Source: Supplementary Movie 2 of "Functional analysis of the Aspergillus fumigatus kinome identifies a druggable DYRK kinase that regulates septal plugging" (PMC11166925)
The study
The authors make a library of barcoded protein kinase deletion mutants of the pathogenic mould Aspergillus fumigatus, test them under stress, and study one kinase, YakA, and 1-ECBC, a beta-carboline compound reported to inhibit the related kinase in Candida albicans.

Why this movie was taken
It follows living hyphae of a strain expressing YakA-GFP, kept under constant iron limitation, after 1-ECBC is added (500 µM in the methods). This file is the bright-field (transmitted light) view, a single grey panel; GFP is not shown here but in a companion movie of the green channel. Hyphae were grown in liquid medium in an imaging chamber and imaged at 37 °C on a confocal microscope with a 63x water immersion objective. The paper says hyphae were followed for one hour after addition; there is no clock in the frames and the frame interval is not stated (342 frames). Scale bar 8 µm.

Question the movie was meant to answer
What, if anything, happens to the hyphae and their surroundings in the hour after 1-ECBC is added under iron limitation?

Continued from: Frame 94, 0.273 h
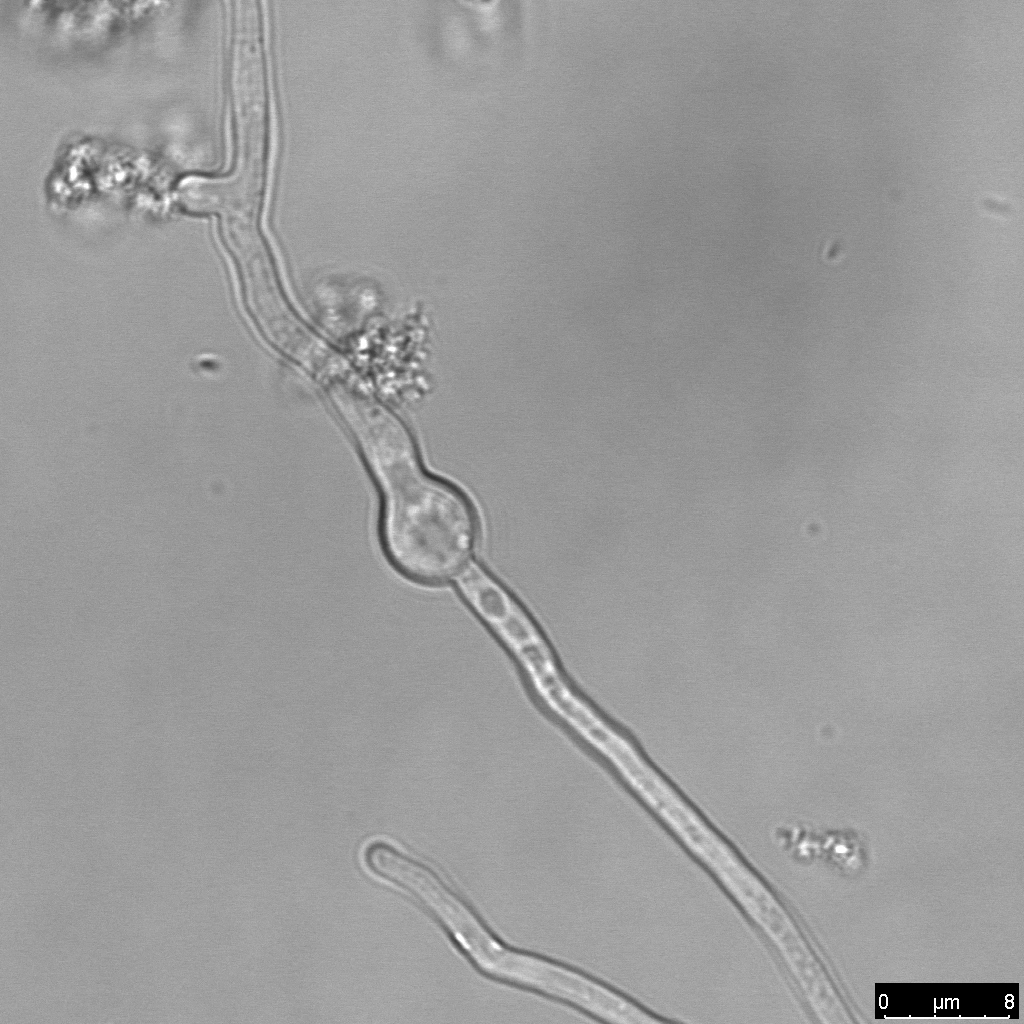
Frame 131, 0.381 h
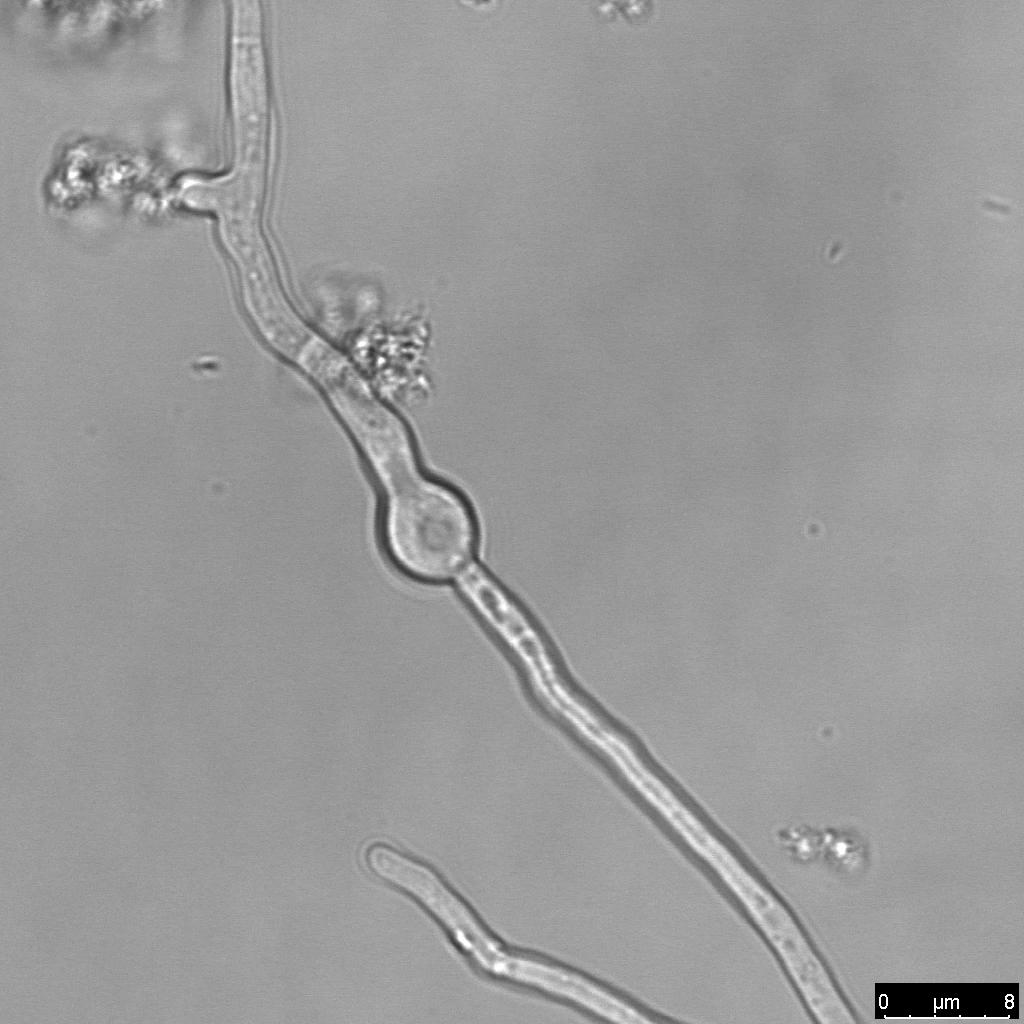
The side branch and the neighbouring hypha stay stalled but intact over another six and a half minutes, long enough for a healthy tip to gain a micrometre or more. Neither visibly lengthens, and both keep their domes, so growth there has now been slow or paused for almost 23 minutes. Intact walls and no escaping contents argue against lysis, although a static outline cannot prove that turgor is normal.

The neighbouring hypha acquires a third refractile body at its bend. A faint patch near the outer wall appears at about 0.28 h and becomes a compact, bright body by about 0.35 h, across the hypha from the first one. Three such bodies at one bend suggest repeated formation or trapping of refractile material there, inside the hypha or on its wall.

The conidium's mottled interior gradually gives way to a smoother one with a small central ringed body, probably a vacuole or another organelle. Much of this, and the bright core replacing the row of bodies in the lower germ tube, accompanies a focus shift midway that darkens every wall, so it is weak evidence for vacuole fusion. The same shift sharpens the upper septum and reveals an oblique line beside the lodged clump. This is probably a second septum, since a YakA-GFP spot sits there in the companion movie. The shadow in the medium fades, further weakening any case for secretion.

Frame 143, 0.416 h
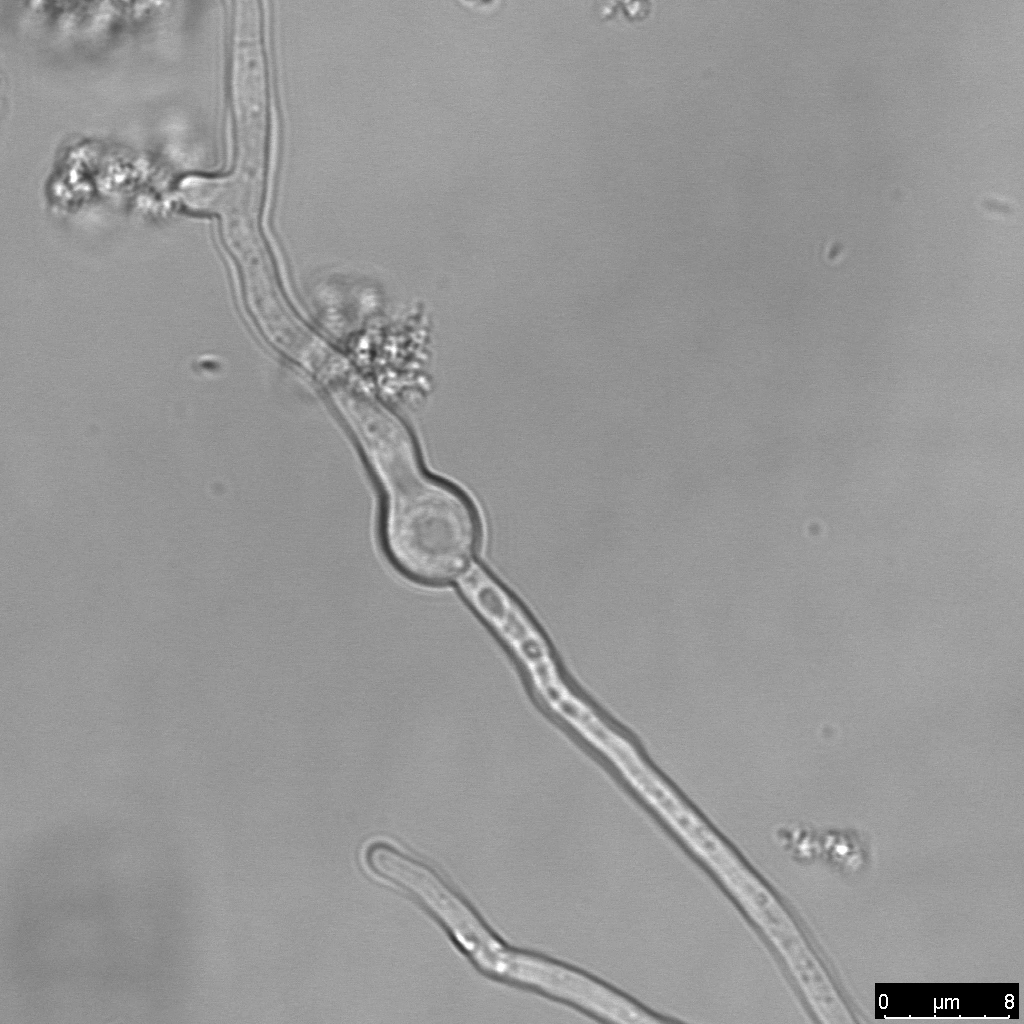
The germling keeps its vacuole-like compartments in the lower germ tube while growth stays stalled. Over these two minutes the oval nearest the conidium becomes broader and clear-rimmed, and a file of smaller bodies gradually re-emerges beyond it from the bright core. Vacuoles could be swelling or rounding up, but granules in the upper hypha switch from bright to dark as its walls thin, so a slow focus change explains much of this. The row's return supports the earlier caution: those bodies had probably gone out of focus rather than fused. The ringed body in the conidium also looks larger, with the same caveat.

Neither the side branch nor the neighbouring tip measurably lengthens, swells or collapses, although two minutes adds little to the case for a stall. The diffuse shadow beyond the neighbouring tip appears in open medium only in the last half minute, with no connection to a hypha. It is probably an aggregate drifting far out of focus, like those that settled earlier, not leaked cytoplasm.

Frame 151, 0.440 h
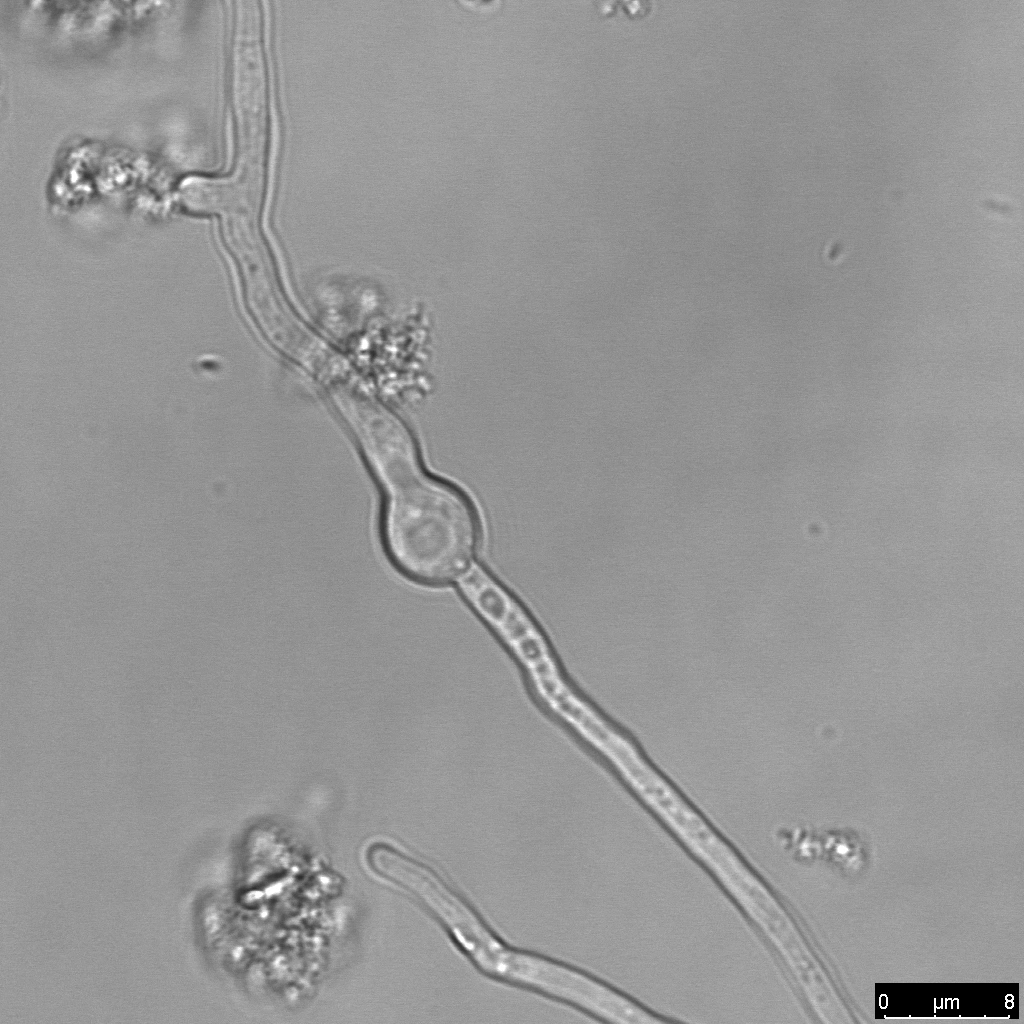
The neighbouring hypha stays intact and stalled as another aggregate settles out of the medium close to its tip, and the hypha did not release it. The diffuse shadow noted earlier drifts about 10 µm toward the tip and sharpens steadily over some 85 seconds. It becomes a granular mass roughly 10 µm across, with a narrow gap still separating it from the dome. Burst cytoplasm would spread outward from a broken apex, whereas this material arrives from open medium and the dome keeps its outline.

The aggregate holds a straight, highly refractile rod about 3–4 µm long. This could be a crystal, and the aggregates also give signal in the companion green channel, as did the clumps present at the start; the authors describe the material as precipitate. If it is 1-ECBC, the dissolved dose reaching the cells may be below the nominal 500 µM.

The refractile rod at this hypha's bend is still lengthening, to about 2 µm from about 1.5 µm a few minutes ago, which fits a growing crystal better than a lipid droplet.

In the germling, the conidium's ringed body and the germ tube's ovals persist with only small shifts, so these probable vacuoles are fairly stable. This interval is too short to test growth further.

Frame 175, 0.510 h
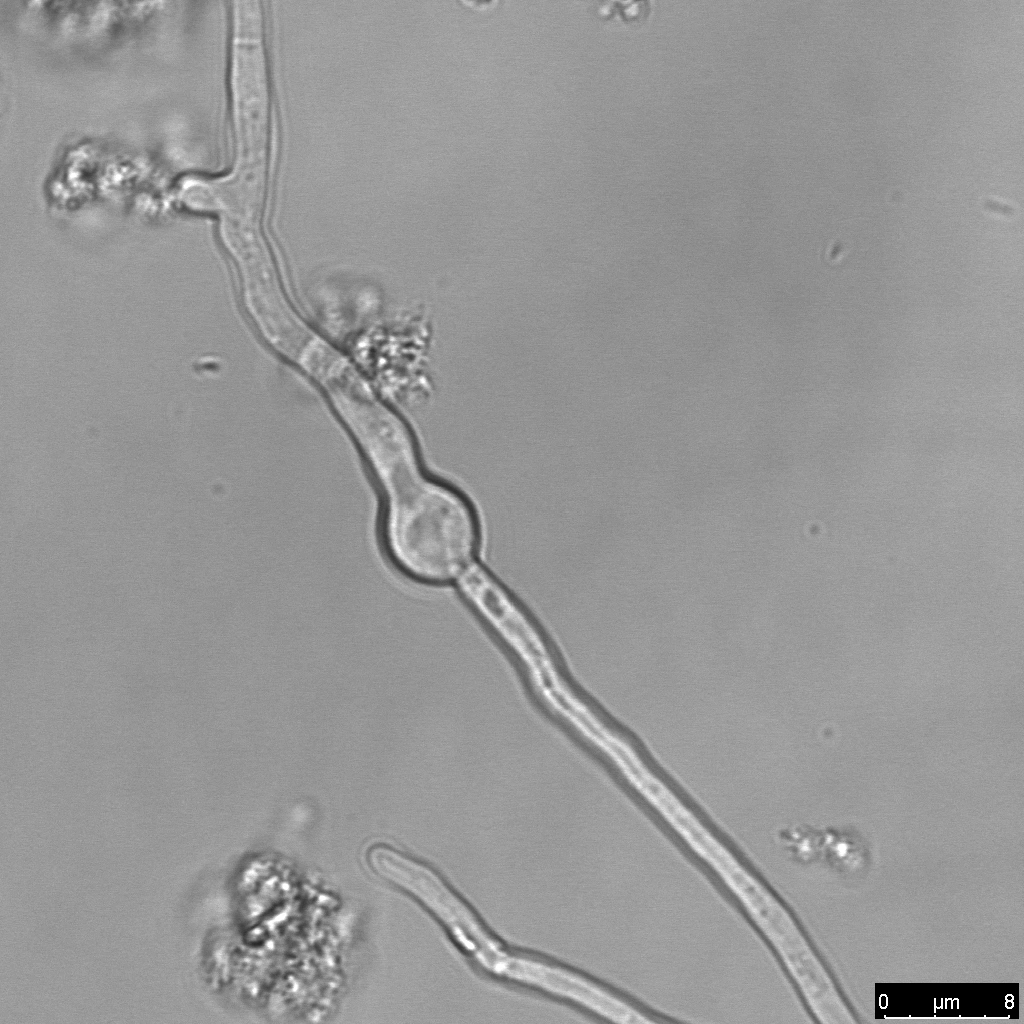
The neighbouring hypha and the germling remain intact but stalled at about half an hour. Neither the domed tip nor the side branch lengthens measurably over these four minutes, in which a vigorously growing tip should gain a micrometre or more. The aggregate beside the neighbouring tip drops back by a micrometre or two within the first 40 seconds, then stays put, so it has probably come to rest on the chamber floor. It stays separated from the dome, again arguing against a burst apex. Particles arriving close to a tip therefore need not stick to it, which leaves chance settling open for the aggregate on the side branch.

The conidium's ringed body fades, returns and fades again, and the oval nearest the neck persists while those beyond it blur into a bright core. These probable vacuoles thus show no lasting fusion or fragmentation, and the darker walls point to refocusing. The same refocusing makes the oblique line beside the upper clump clearer inside the hypha, modestly favouring a second septum.

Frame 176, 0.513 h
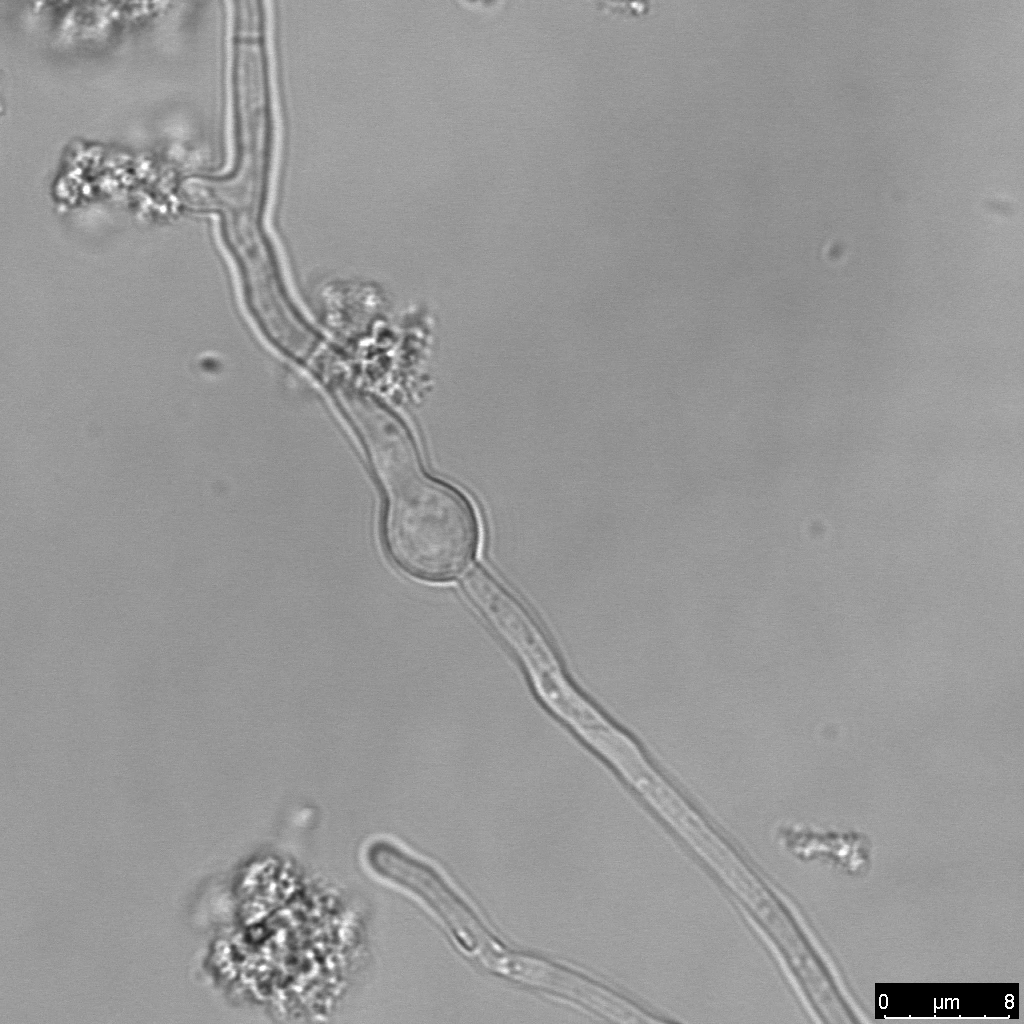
The germling shows no growth, rupture or leakage over these ten seconds, and its apparently abrupt internal change is a refocus: walls of both hyphae thin and reverse contrast while free aggregates sharpen at the same moment.

The new plane does show the lower germ tube better. Its bright core is gone, replaced by fine granules, a few small round bodies near the conidium and a smoother stretch beyond the bend. The core was therefore largely optical and says nothing about vacuole fusion or condensed cytoplasm. The granules are probably small vacuoles, lipid droplets or other organelles, and the smooth stretch could be a larger vacuole. A faint oblique line at its near end may be that vacuole's edge or an elongated organelle; one plane cannot decide.

The conidium looks evenly granular, without the collapse or coarse clumping that can accompany cell death. The line beside the upper clump now crosses the hypha more clearly, strengthening the case for a second septum.

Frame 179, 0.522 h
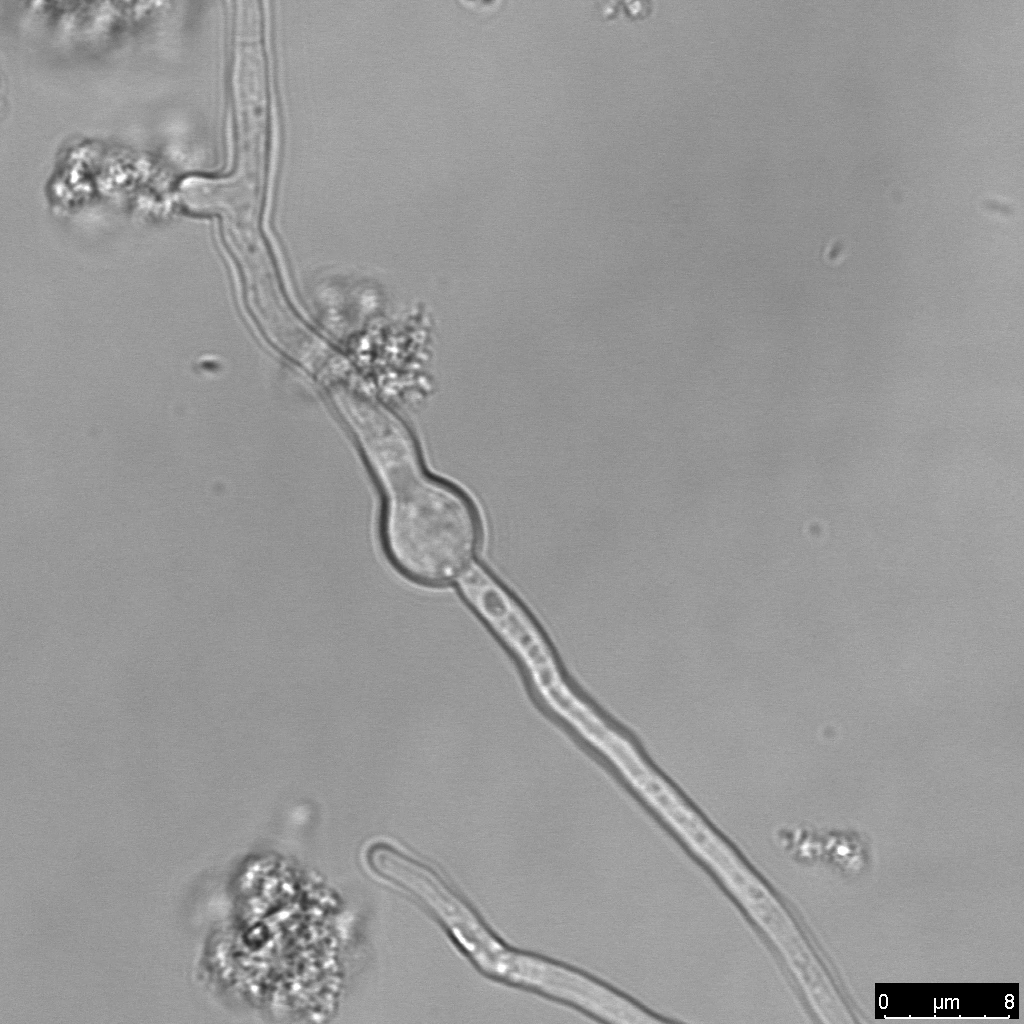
The germling remains intact and its probable vacuoles keep their arrangement through these thirty seconds, too short a time to test growth. The oval in the lower germ tube was faint ten seconds earlier but returns near the neck, with the file of smaller bodies behind it. Simultaneous changes in wall contrast show that focus has moved back, so these compartments most likely persisted out of plane rather than forming anew. The bright core returns with them, confirming that it is largely optical. The smooth stretch and oblique line beyond the bend do not persist, leaving the suggestion of one large vacuole there weakly supported.

A small refractile granule becomes distinct at the conidium's lower neck. A septum probably spans this neck, because the companion movie shows a steady YakA-GFP spot at its centre. The granule, however, lies more than a micrometre to one side of that spot, against the conidium's shoulder. It could be a lipid droplet or another dense organelle; a Woronin body plugging the pore would be expected at the spot itself, so plugging cannot be inferred. The conidium stays finely granular, both tips stay domed, and neither hypha releases material.

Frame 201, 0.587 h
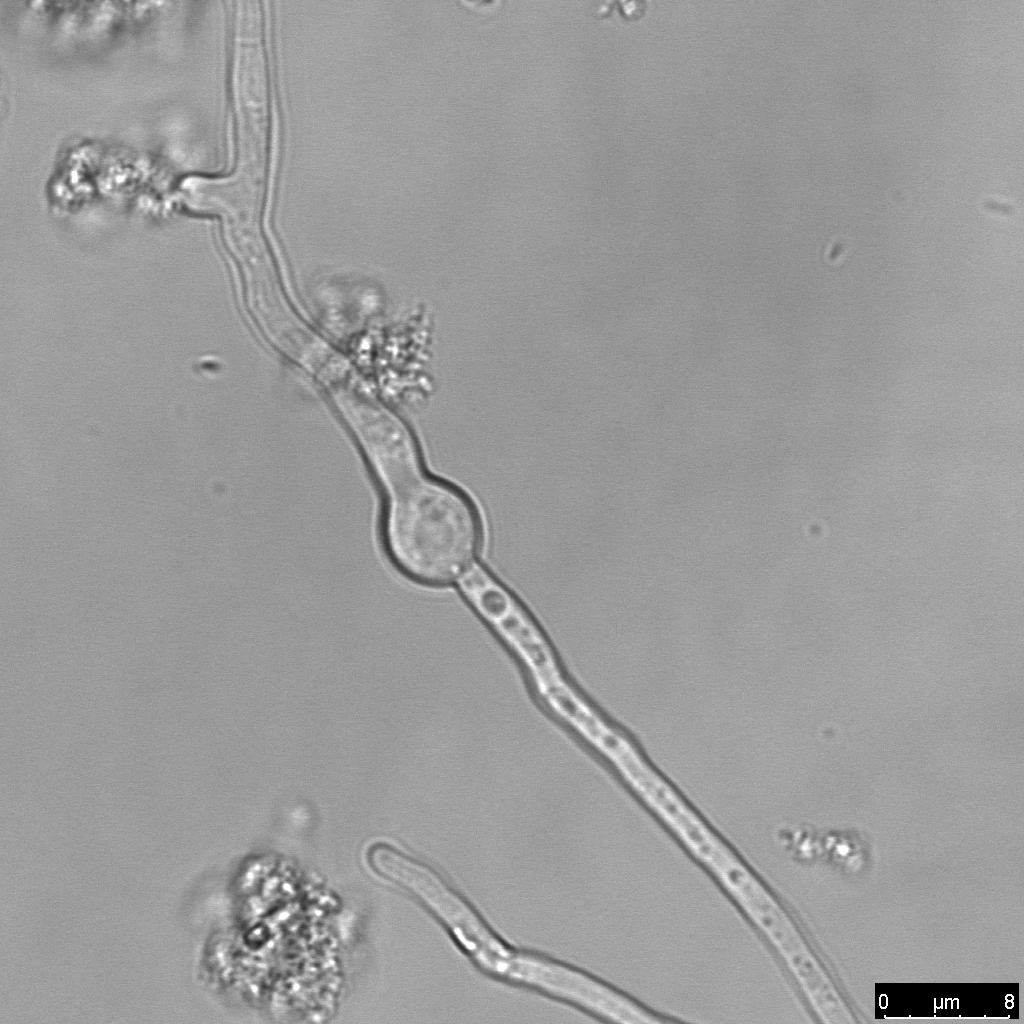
The germling's lower germ tube now carries more distinct round compartments, and part of this change is probably real. Over nearly four minutes, the oval nearest the neck becomes rounder and broader, and discrete bodies appear at intervals well beyond the bend, where the tube had looked mostly bright and finely granular. Focus wavers midway, but wall contrast and the settled aggregate look similar at the start and end, so refocusing explains less of this than in earlier comparisons. The bodies are probably vacuoles rounding up, enlarging or being redistributed; lipid droplets are possible for the smaller ones. Stress can reshape vacuoles in other fungi, but without an untreated control neither 1-ECBC nor iron limitation can be assigned as the cause.

The conidium shows a ringed body again, as it has intermittently before, and bright granules in the upper hypha may only reflect focus. Both visible tips remain stalled at 35 minutes, domed and without leakage, so this internal remodelling accompanies arrested growth rather than lysis.

